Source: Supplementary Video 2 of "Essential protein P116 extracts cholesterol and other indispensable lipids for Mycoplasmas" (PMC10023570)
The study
The authors examine the structure and function of P116, an essential and strongly immunogenic protein of this small, wall-less human pathogen, earlier reported to contribute to host-cell adhesion. They raised mouse antibodies against its extracellular part.

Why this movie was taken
To test anti-P116 polyclonal antibodies on living M. pneumoniae (strain M129, no genetic change stated) attached to a chamber slide, in PBS with 10% serum and 3% gelatin at 37 °C. The caption's "P1116" is presumably a typo for P116. Companion movies show antibodies against the adhesin P1 and a control. Single panel, greyscale, apparently phase contrast; no fluorescent marker. Images were taken every 0.5 s and are shown at 20 frames per second. Blank frame(s) early in the movie mark antibody addition; the methods say after the first 60 s of a 10 min observation. The file has about 479 distinct frames, so it may not cover all 10 min. No clock or scale bar is visible.

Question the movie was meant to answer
What do the attachment and movement of the cells look like before and after the antibodies are added?

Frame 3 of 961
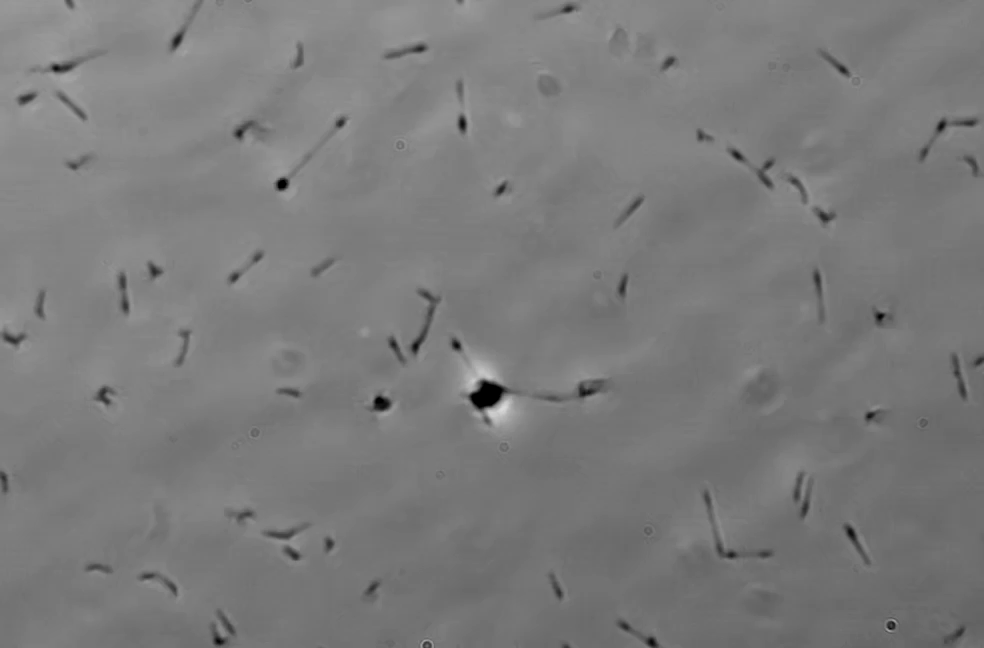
These are living *Mycoplasma pneumoniae*, wall-less bacteria held in shape by an internal cytoskeleton and, in this assay, attached to a chamber slide. In other work, each cell carries a polar attachment organelle in which adhesins, including P1 with its partner P40/P90, bind sialylated receptors. Repeated binding and release, driven by the organelle's internal core, pulls the cell forward with that pole leading. P116 is another essential surface protein, earlier linked to adhesion. Antibodies against its extracellular part will test whether covering it makes cells stall or let go, as would be expected if gliding or grip depended on it.

No antibody has been added yet, so this is the baseline. Most cells lie flat and separate in one focal plane, which fits attachment along the glass. Many are slender rods with a denser swelling and a tapering end; the attachment organelle itself is too small to identify confidently here. Some are bent or V-shaped, and a few dense bodies are joined by a thin filament, probably daughters pulling apart after division, though cells stretched between two anchor points would look similar. One large, dense clump with cells extending from it is probably an aggregate. A single frame cannot show gliding; that needs the following frames.

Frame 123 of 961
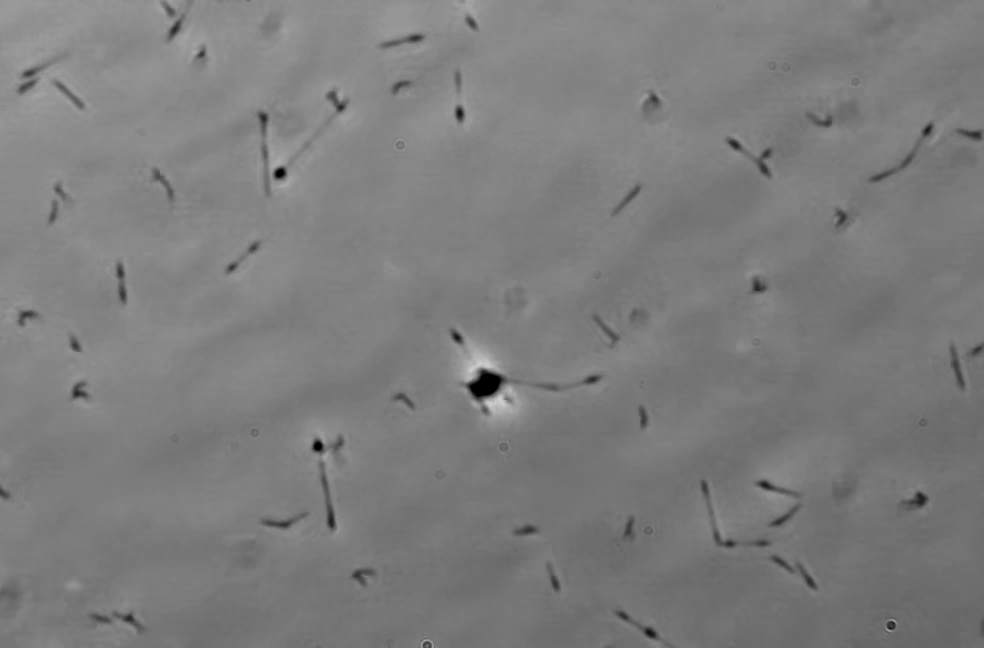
Before antibody has visibly been added, many cells are gliding, which the first frame alone could not show. Over roughly 30 s (assuming each image is stored twice), free rods and bent cells leave their positions and others appear, while attached cells remain about as numerous. They stay flat in the focal plane, favouring gliding over drifting, though not every individual can be followed. Their adhesins are probably binding and releasing the surface in repeated cycles.

Another group barely moves: the dumbbell, the thread-linked pair, the V-shaped pair and the large clump keep their arrangement. They are probably held at several points or pulled by opposing poles, so immobility alone will not indicate an antibody effect.

The dense round body left of the clump first moves toward it, then travels away with slender cells attached, probably as towed cargo. Near one edge, a bent cell lengthens as its neighbour separates, consistent with traction against an anchored end. The intervening blur is defocus, not detachment.

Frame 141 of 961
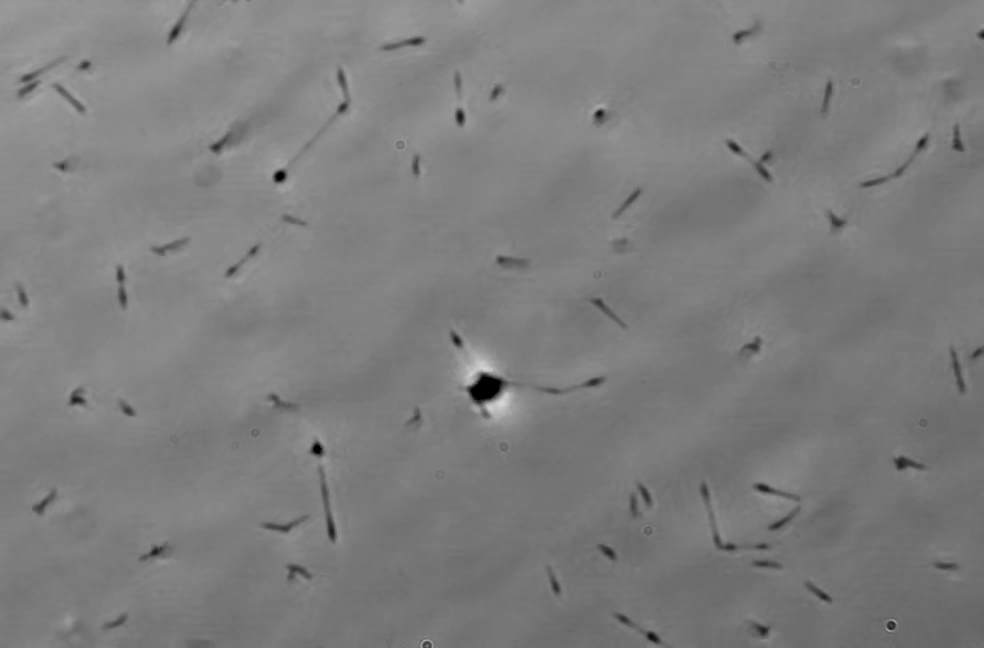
In this 4.5 s or so, still apparently before antibody, the cells keep gliding at full pace. Beside the thread-linked pair, a long rod parts into two shorter pieces that move away from each other, one sideways with part of its body blurred, perhaps lifted off the glass. This may be the final separation of two daughters, with gliding at opposite ends breaking their link, but two cells overlapping end to end would look the same.

The bent cell beside the round body in the lower group glides around it and off by roughly two cell lengths, while the body stays put and its long attached cell extends only slightly. The body is therefore not being towed now, perhaps because its partners no longer pull together. A cell at the far end of the thread also straightens outward without moving the thread.

The clump, dumbbell and V-shaped pair hold, so the mobile and anchored groups both persist.

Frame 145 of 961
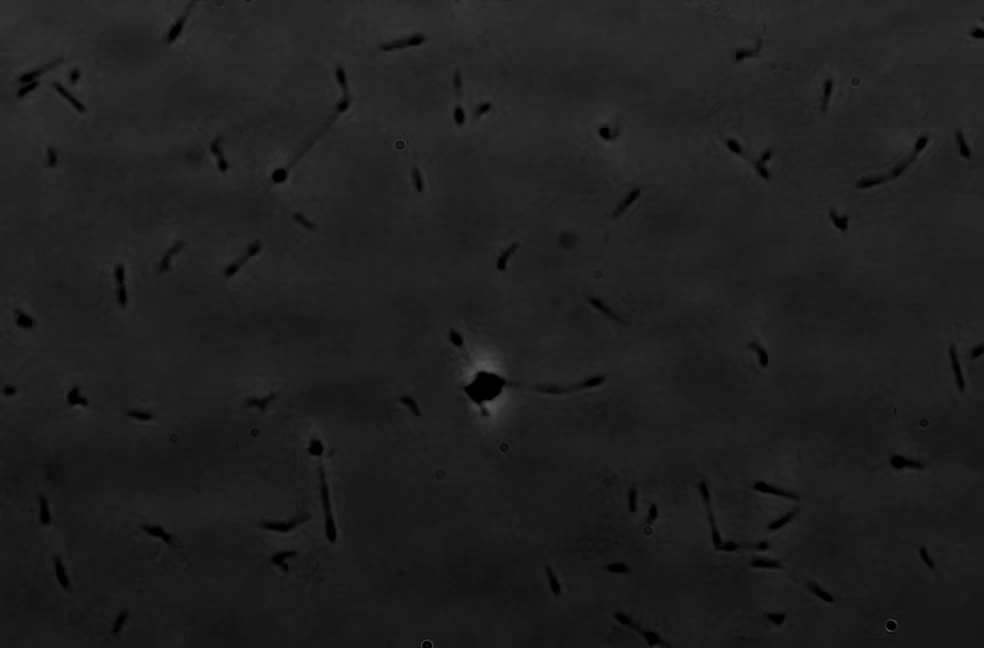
The attached cells keep their hold through what is probably the start of antibody addition. One fully white, saturated view separates the last normal view from this dim one, as if stray light flooded the chamber when it was opened, so it probably marks the addition. The dimming makes the cells look denser, so contrast says nothing about their state. The thread-linked pair, dumbbell, V-shaped pair, and clump with its extended cells barely shift, and free cells remain about as numerous. Any flow was therefore too weak to strip them off, and their adhesin bonds still hold.

Free cells have turned or moved, often by about half a cell length. Near the thread, the partly blurred cell now lies bent and in focus, consistent with its raised part settling back on the glass. Different cells turn in different directions while neighbours stay put, which favours individual gliding over a common push, though local flow could contribute. Individual cells can be followed across the white view with shifts like those of normal gliding over about 1 s, so recording probably did not pause for long. No antibody effect is evident; binding may have barely begun.

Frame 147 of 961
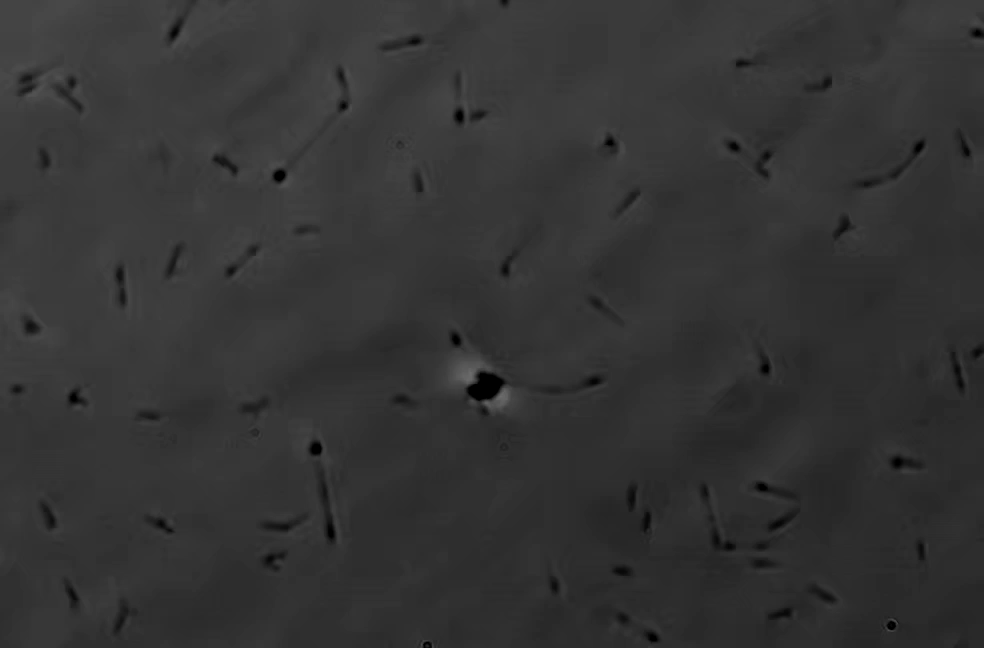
The attached cells still hold the glass and the free ones still move, so neither adhesion nor motility has visibly failed in these first moments after the probable antibody addition. Nominally only 0.5 s has passed, too little for much antibody to reach and bind P116, though a pause in recording could hide a longer gap.

Many free cells shift by up to about half a cell length or swing round. Near the thread, a bent cell straightens, as does another beside the dumbbell; below the thread, a short rod pivots. Above the clump, a cell draws out a thin tail behind its dense end, perhaps pulling against a rear attachment. Their directions differ, still favouring individual gliding over a common push.

The thread-linked pair, dumbbell and V-shaped pair hold, while the clump changes outline slightly. A blurred body above the clump disappears, probably a suspended cell that drifted off or left focus rather than an attached cell letting go.

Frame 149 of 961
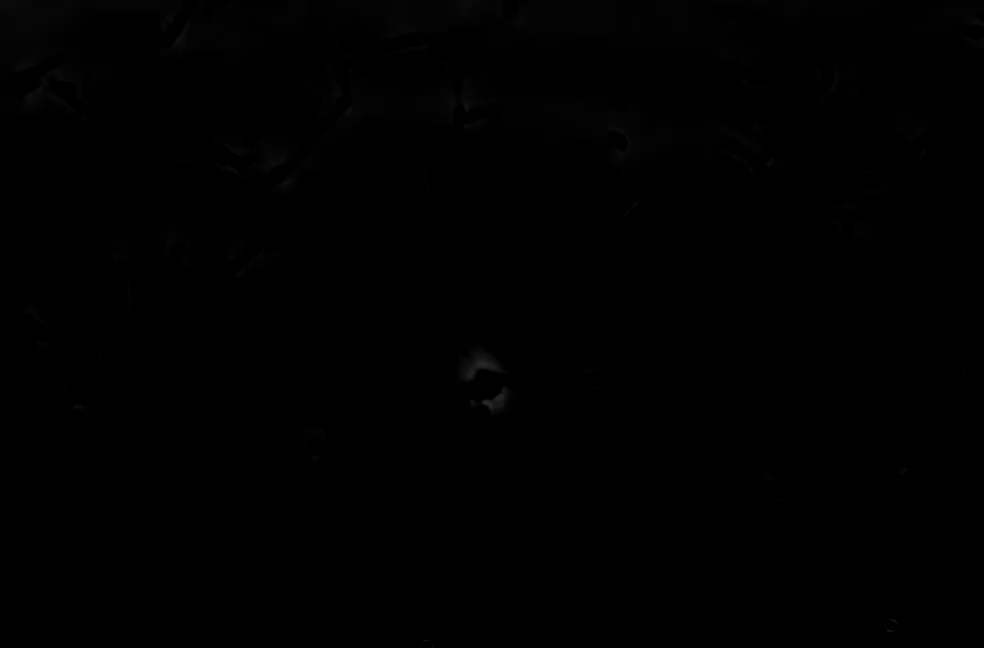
The cells' response cannot be read here, because almost all the light is gone. This blackout is probably the end of the same disturbance that began with the white view about 1.5 s earlier, rather than a separate event. The addition therefore falls somewhere between the white view and this one, and the gliding seen in the two dim views belongs to the moment of addition, not to undisturbed baseline.

With strong brightening, the thread-linked pair, the clump with its halo and several cells in the upper part of the field still show as faint outlines where they were before. That would fit continued attachment, but the outlines may be carried over by video compression, so they are weak evidence. Cells missing elsewhere are unlit, not detached.

If anti-P116 is now entering, it must still mix and diffuse to the glass before binding the cells. The first useful test is whether the anchored groups and gliding cells remain when light returns.

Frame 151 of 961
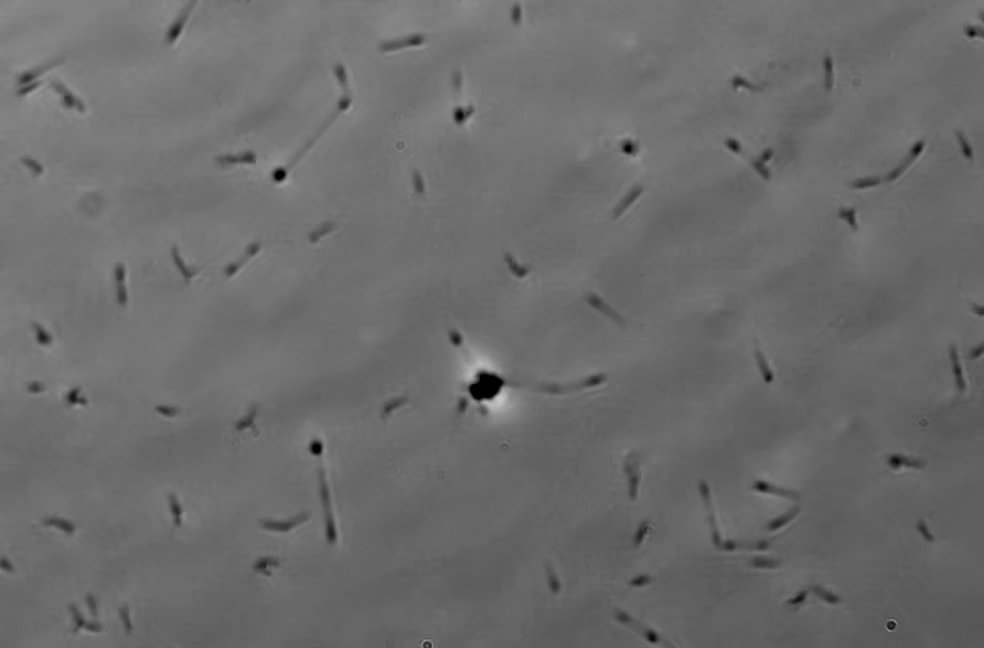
The cells have kept their grip through the probable addition of antibody. With the light back, flat rods, bent cells and paired cells again populate the whole field, so those missing in the dark were unlit, as suspected. Any flow was too weak to strip them off, and their adhesins are probably still bound to the glass.

The thread-linked pair still spans a straight thread, which suggests that both ends remain anchored and under tension. The clump keeps its long extended cell, and the round body below it keeps its slender partner. Many of the faint outlines seen in the dark coincide with cells here, making a long recording gap less likely, although those outlines may have been carried over from earlier images.

So little time may have passed that few antibodies have reached P116. Persistence here therefore shows survival of the addition, not resistance to the antibody. Some cells look soft, but this is probably focus or compression. Whether they still glide requires the next lit frames.

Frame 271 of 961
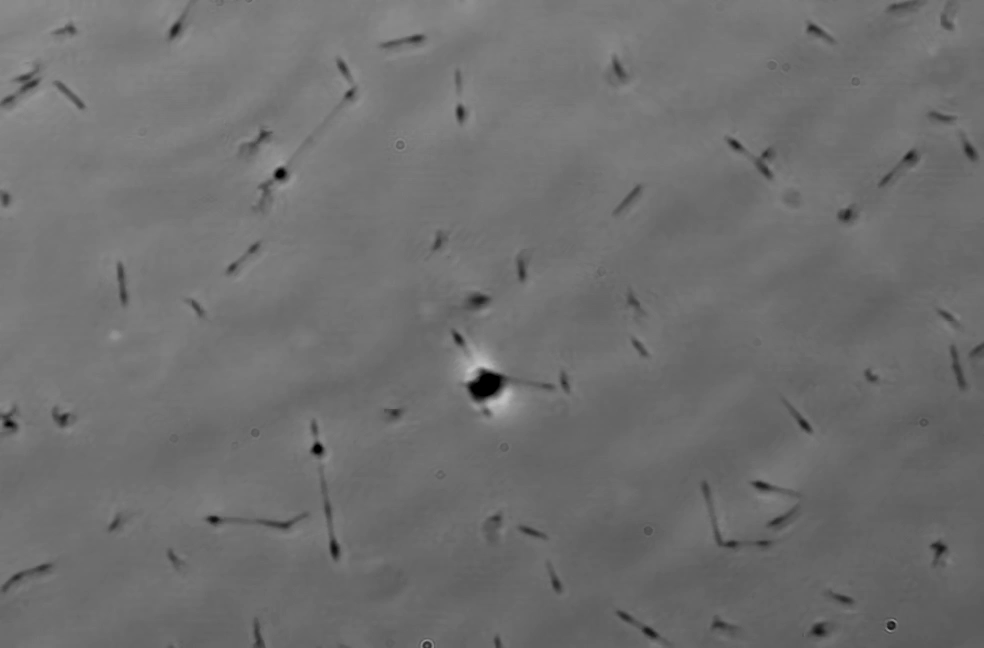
The cells keep both their grip and their gliding through roughly the first 30 s after the probable antibody addition, the first useful test so far. About as many remain attached, and free cells across the field continue to change position and direction, so their adhesins are probably still cycling on the glass. Either antibody has not yet covered enough P116, or covering it does not quickly block adhesion or motility; this interval cannot separate the two.

Anchored groups also stay put but still pull. Near the lower round body, passing cells meet the bent cell; one dense cell seems to join its end, and the pair then draws out to about twice the original length, probably by traction against an anchored end. The clump's long extension splits and its far part leaves, so what I called one cell was probably two end to end.

The cells' slimmer look late on is refocusing, not shrinkage.

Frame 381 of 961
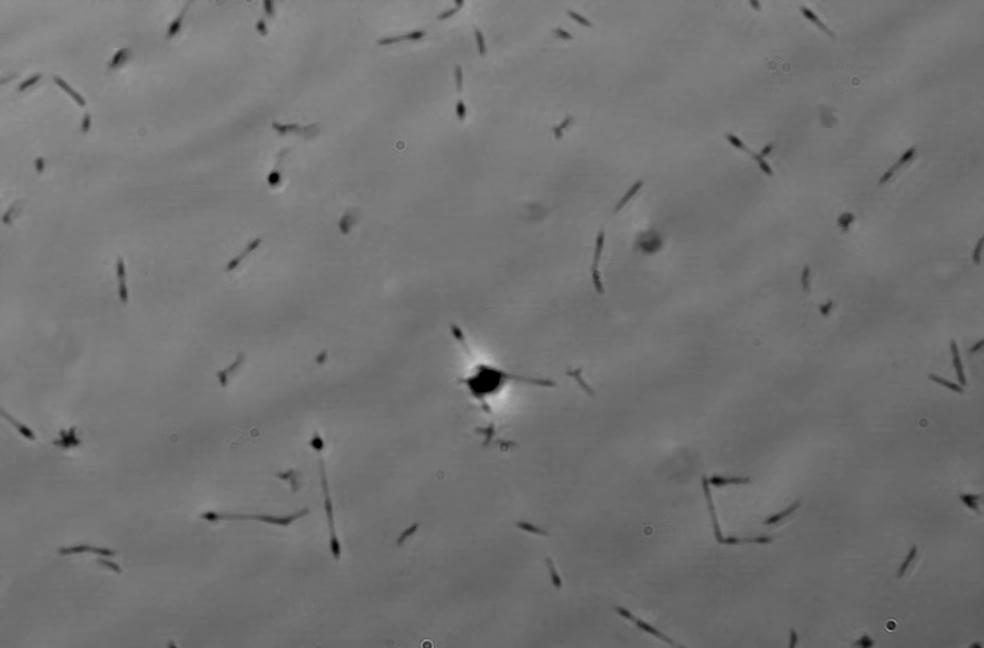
About a minute after the probable antibody addition, the cells still glide and hold the glass: free cells across the field keep changing place and direction, and attached cells remain about as numerous. If anti-P116 has bound by now, it has not quickly stopped either activity.

Traction now breaks the long-lived thread. As a glider touches its lower body, a small bead appears along the thread, and within about 2 s the thread parts between its two ends. Both stumps recoil: one curls beside the dense lower body, which stays, and the other trails as a flexible tail behind the upper cell as it leaves. The link itself therefore snapped under tension; neither stump slipped off its body. This may have completed a division, although a membrane tether between cells would snap in the same way. The lower round body also loses its short partner, and a cell glides up to the free end of the V-shaped pair.

Near one edge, a short rod creeps up to a compact lobed body over about 10 s and joins it as a small star-shaped cluster. Bivalent antibodies could cross-link cells, but chance collision is equally possible. The blurred bodies drifting past are probably suspended cells or debris; I see no attached cell lifting off to produce them.

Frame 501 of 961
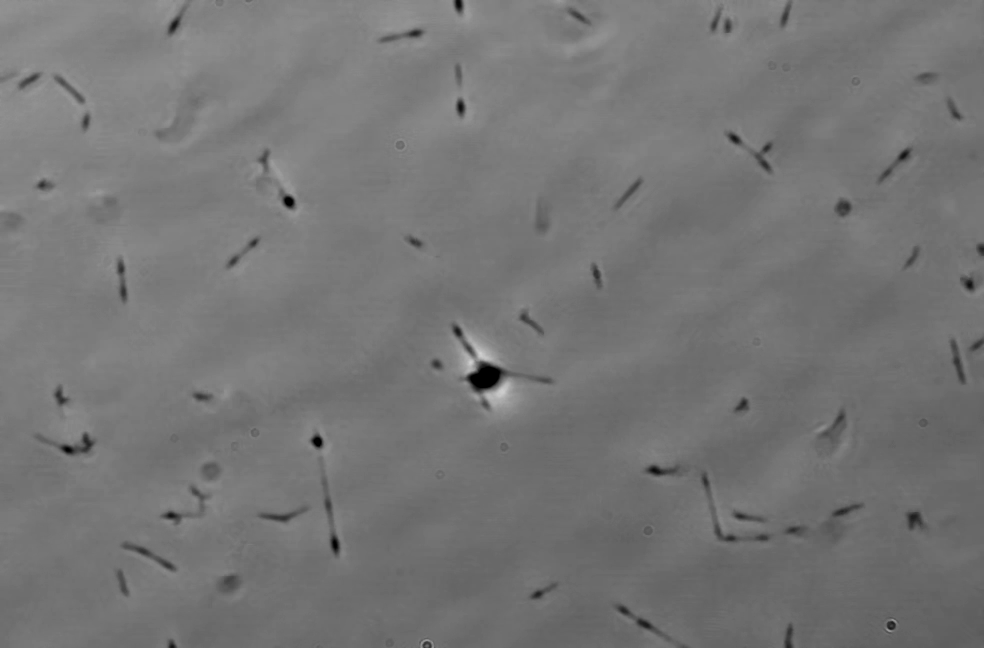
About 90 s after the probable antibody addition, the cells still divide into gliders and holders. Free cells keep changing place, but a dozen or so rods and pairs, including several single rods, barely move for this half minute. They could be firmly anchored or newly stalled; these views alone cannot tell which.

Traction still works. The drawn-out pair below the clump holds its stretch, then parts: its dense end withdraws while the bent cell stays, so pulling beat the link, not the bent cell's grip. The dense body left by the snapped thread shifts by less than a cell length and then holds, still carrying its short stump. A passing cell later meets the stump and swings around it, sometimes in line with it, so the stump looks longer only while the cell is there; no new thread forms. The cell at the V-shaped pair's tip swings to its other side.

The star-shaped cluster loosens instead of growing, favouring collision over lasting cross-linking. Blurred, sometimes elongated bodies seem slightly more common, perhaps cells coming loose, but I see no clear release, and most cells remain attached.

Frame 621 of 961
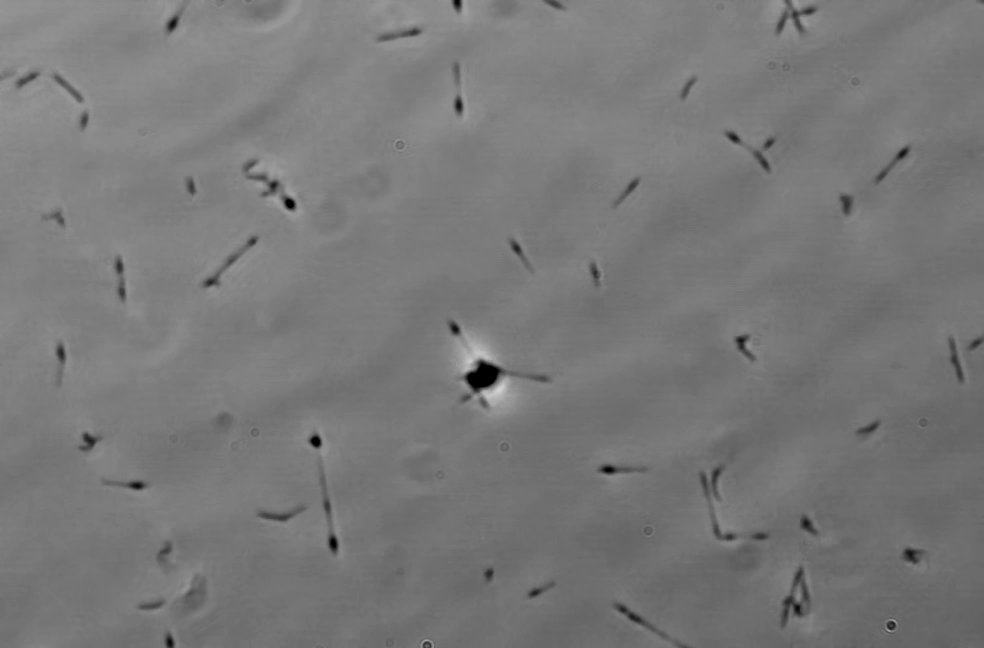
About 2 min after the probable antibody addition, gliding continues while some gliders come to rest. A cell near one edge creeps to a halt and straightens behind a thin tail; another stops above the clump, and a third beside the V-shaped pair. Each then holds for roughly 15–20 s, and most rods that held before still do. Anti-P116 could be slowing them, but gliding cells may also pause naturally, and neighbours still travel and turn freely. Their dense ends stay in focus, so they have stopped without letting go.

Contacts still form and break. The diagonal rod below the threaded round body seems to lengthen only late, when a forked cell reaches its end, so this is probably docking, not stretching. A cell briefly caps the clump's extension, then leaves. Near the bottom edge, several cells gather, then spread into an open frame; the cluster near the opposite edge also sheds members, again arguing against lasting antibody cross-links. Attached cells remain about as numerous, so grip broadly persists.

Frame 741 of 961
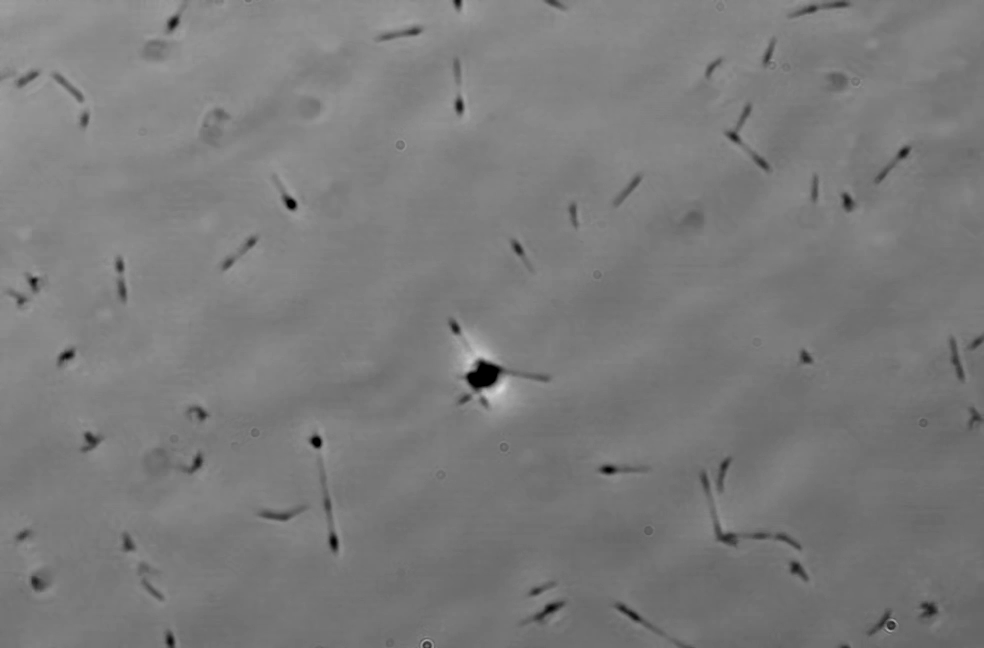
About 2.5 min after the probable antibody addition, the cells still hold and glide, but some long-held attachments give way. The cell docked on the diagonal rod keeps pulling outward, drawing the chain to about twice the rod's own length with three dense spots in line. Within about half a second it comes off, bends into a C and moves away in focus along the glass, while the inner rod stays put. The contact between the cells failed, and neither lost the surface.

Near the lower round body, a passing crooked cell touches a rod that had long held still. The rod bends, swings diagonally, holds again for some seconds, and by the end curls into a crooked shape. At least some holders are therefore not permanently locked.

The open frame of cells near the bottom closes, draws into a long rod and disperses, again arguing against lasting cross-links. Another cell extends the V-shaped pair's chain. Several free cells now look compact or crooked, perhaps held at fewer points, but similar shapes occurred earlier. Attached cells remain about as numerous, and the brief field-wide blur was defocus, so any loss of grip is limited.

